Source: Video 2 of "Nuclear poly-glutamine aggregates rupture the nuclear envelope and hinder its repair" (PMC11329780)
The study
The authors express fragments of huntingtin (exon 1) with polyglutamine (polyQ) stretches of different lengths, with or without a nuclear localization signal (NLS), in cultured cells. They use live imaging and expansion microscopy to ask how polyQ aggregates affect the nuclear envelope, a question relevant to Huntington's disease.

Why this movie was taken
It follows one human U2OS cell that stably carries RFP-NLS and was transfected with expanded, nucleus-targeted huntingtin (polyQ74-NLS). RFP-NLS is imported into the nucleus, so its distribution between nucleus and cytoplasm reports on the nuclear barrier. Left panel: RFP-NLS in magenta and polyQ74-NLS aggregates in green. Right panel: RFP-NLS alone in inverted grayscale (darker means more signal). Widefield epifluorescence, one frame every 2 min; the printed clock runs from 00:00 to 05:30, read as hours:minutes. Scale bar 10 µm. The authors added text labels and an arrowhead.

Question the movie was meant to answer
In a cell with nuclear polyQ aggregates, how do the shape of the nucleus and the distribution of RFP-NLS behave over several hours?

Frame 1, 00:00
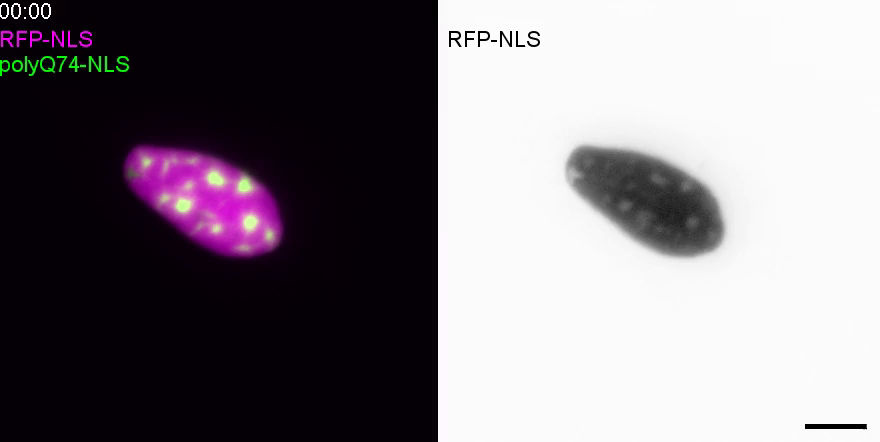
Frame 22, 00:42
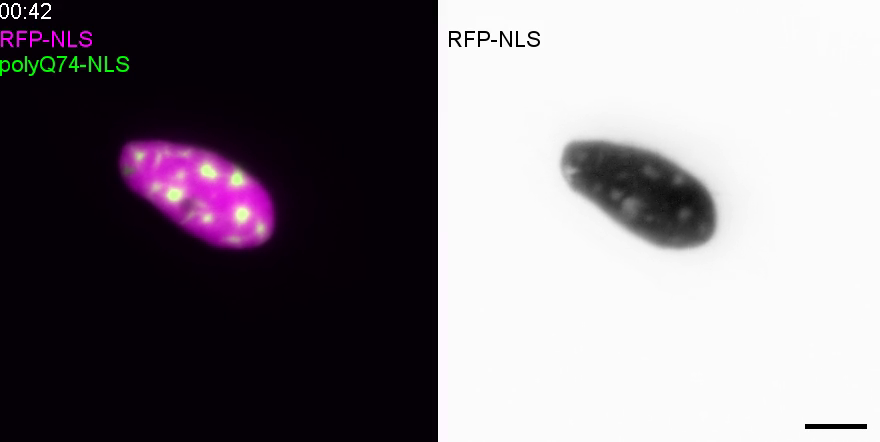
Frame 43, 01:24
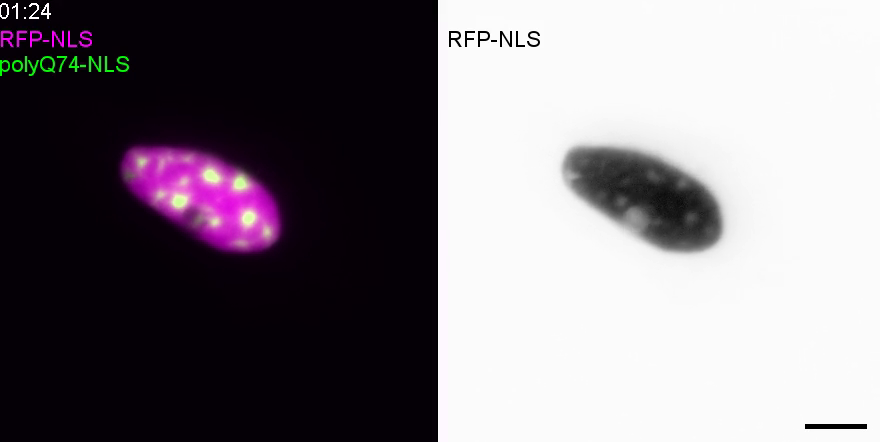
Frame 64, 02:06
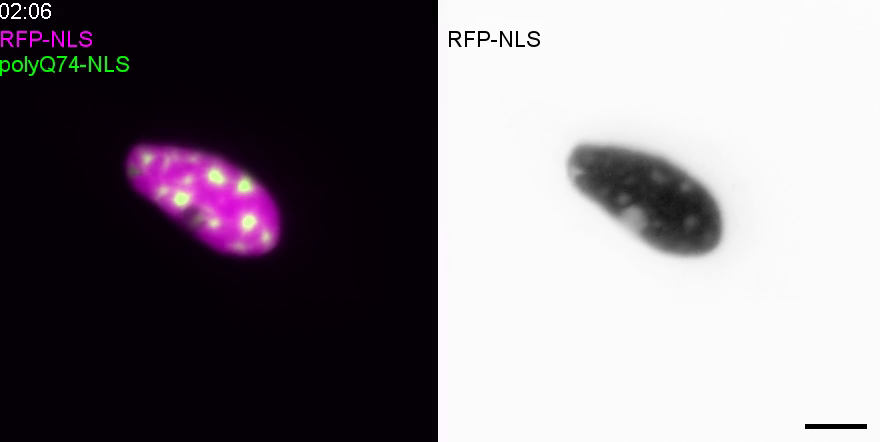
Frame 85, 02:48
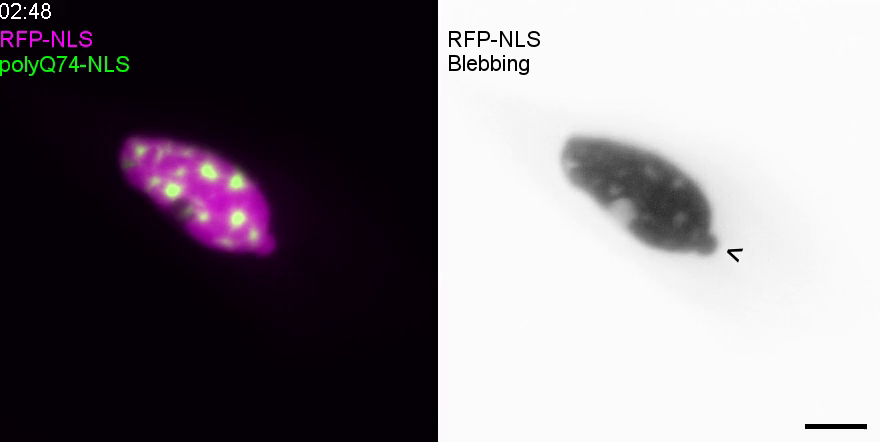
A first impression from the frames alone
A round RFP-excluding body emerges from within the nuclear outline to its edge, indenting the nucleus before the leak. A faint pale spot at the start becomes a distinct patch inside the projected nuclear outline, reaches the border between about 01:32 and 01:44, sits in a notch by 03:10, and after rupture stands out as a discrete round body that later protrudes from the flank. Its outward course relative to the nucleus is largely one-way over hours. It stays RFP-poor when reporter fills both compartments, so it is not simply a cytoplasm-filled fold. Inference: a vacuole, swollen endolysosome or lipid droplet pressed over or under the nucleus and slid or squeezed outward, or less likely a body expelled from the nucleus. The early enlargement could be real growth or increasing indentation. The indentation precedes leak and bleb, so an organelle might add to nuclear stress, but the bleb forms elsewhere and causation is speculative.

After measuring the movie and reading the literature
A round cell body dents the leaking nucleus
In one human cell with huntingtin clumps in its nucleus, a round object about 4 micrometres wide, probably a vacuole or fat droplet outside the nucleus, dents it, shifts to its edge over hours and stays distinct after the nucleus leaks.

What cannot be tested comes first: this widefield movie has no depth slices and no membrane, lamin or organelle marker, so neither the identity of the body nor its role in rupture can be settled, and it is one body in one cell.

The object itself is real. Beside one of the large polyQ aggregates a pale patch lies within the projected nucleus at the start, strengthens, opens to the flank, and after the leak stands out as a round body about 3.6-3.9 µm across. With every frame registered on four aggregates its centre moves about 3.3 µm outward in five and a half hours, largely one way. Four aggregates held out of the registration shift by at most 0.8 µm, so the net movement stands while the small steps in the middle of the movie do not. The aggregates' own RFP deficits do not rise with the patch, which argues against focus.

Two details of the first account change. The patch opens to the border by about 01:08 on a half-intensity measure, not 01:32-01:44. And the early enlargement need not be growth: a sphere of the final size, partly sunk into the nucleus, fits early frames as well as one of free size. Against this, a plain disc fits slightly better, and the model fails after frame 36, where the notch is wider than the body. Growth remains open.

The body is best read as a cytoplasmic organelle outside the envelope. Just after the leak it holds less reporter than nucleus or adjacent cytoplasm (36 against 75 and 48), though late in the movie it no longer differs from the thin cytoplasm outside it. The place it left fills again, no aggregate travels with it, and nuclear reporter makes no step as the notch opens. Expulsion from inside the nucleus is unlikely, not impossible.

The dent deepens before nuclear RFP falls steeply (177 at frame 60, 128 at 96, 72 at 98). But the bleb tip is about 17 µm away, and the 2 other RFP-NLS cells filmed rupture without such a body. Causation is speculation.

Fig. 1H of the source shows notch and body unmarked, and I found no mention in the passages retrieved; the paper does describe deformation by cytosolic aggregates. Nuclear indentation by cytoplasmic droplets is known in hepatocytes (PMC10120019). This is a well-measured single example of a known kind, useful mainly as a caution that a dent in such nuclei need not be made by an aggregate.

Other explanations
(1) Intranuclear body expelled through the envelope (about 7%). For: it starts wholly inside the projected outline and ends outside. Against: nuclear RFP makes no step as the patch opens to the flank (largest two-frame drop in frames 20-50 is 2 of about 178), and the site refills. Not excluded without z.
(2) Real growth of the body early, such as a swelling vacuole (about 25%, overlapping with the best explanation). For: apparent diameter 2.75 to 4.0 µm, and the plain disc fits best. Against: a fixed size sunk deeper is nearly as good early, and there is no later growth.
(3) Cytoplasm-filled fold (about 3%). Against: darker in reporter than adjacent cytoplasm at frames 98-125.
(4) Focus, drift or display artefact (under 3%). Against: aggregate contrast does not rise; spots held out of registration move at most 0.8 µm.
(5) polyQ aggregate or nucleolus-like exclusion (under 2%). Against: no matching green spot; it leaves the outline.

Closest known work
Nearest opened: PMC10120019 (passages): oleate-induced lipid droplets indent hepatocyte nuclei, with more sharp indentations of 1-5 µm radius. Same: round cytoplasmic inclusions of this scale dent the nucleus. Differs: lipid-loaded hepatocytes, no polyQ; no hours-long shift to the edge in the passages read. Left as new: one time-lapse example of such a body shifting from over or under the nucleus to its edge in a polyQ cell. That paper cites Ivanovska et al. (bioRxiv 2022), whose title says small lipid droplets indent a nucleus, dilute the lamina and cause rupture; I saw only the reference, and it would make even the causal reading a known kind. PMC11329780 (source, opened): cytosolic polyQ aggregates deform nuclei. PMC9107791 (abstract opening only): a yeast nucleus engulfs a globular cytoplasmic portion.

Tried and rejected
A 14-spot registration failed because dim spots collapsed onto brighter ones; replaced with four bright spots and tested on held-out spots. A fixed-radius spherical cap was rejected for frames 36-96. Green dimming under the body as a depth test: 0.79 early, 0.75-0.87 later, confounded by neighbouring aggregates, inconclusive. High-gain green view saturated. Post-rupture border thresholds are unreliable. A first bleb-distance script picked up the printed scale bar; corrected in a check, which replaces my earlier by-eye 15 µm. Seven literature searches found no directly comparable live record; the index is limited.

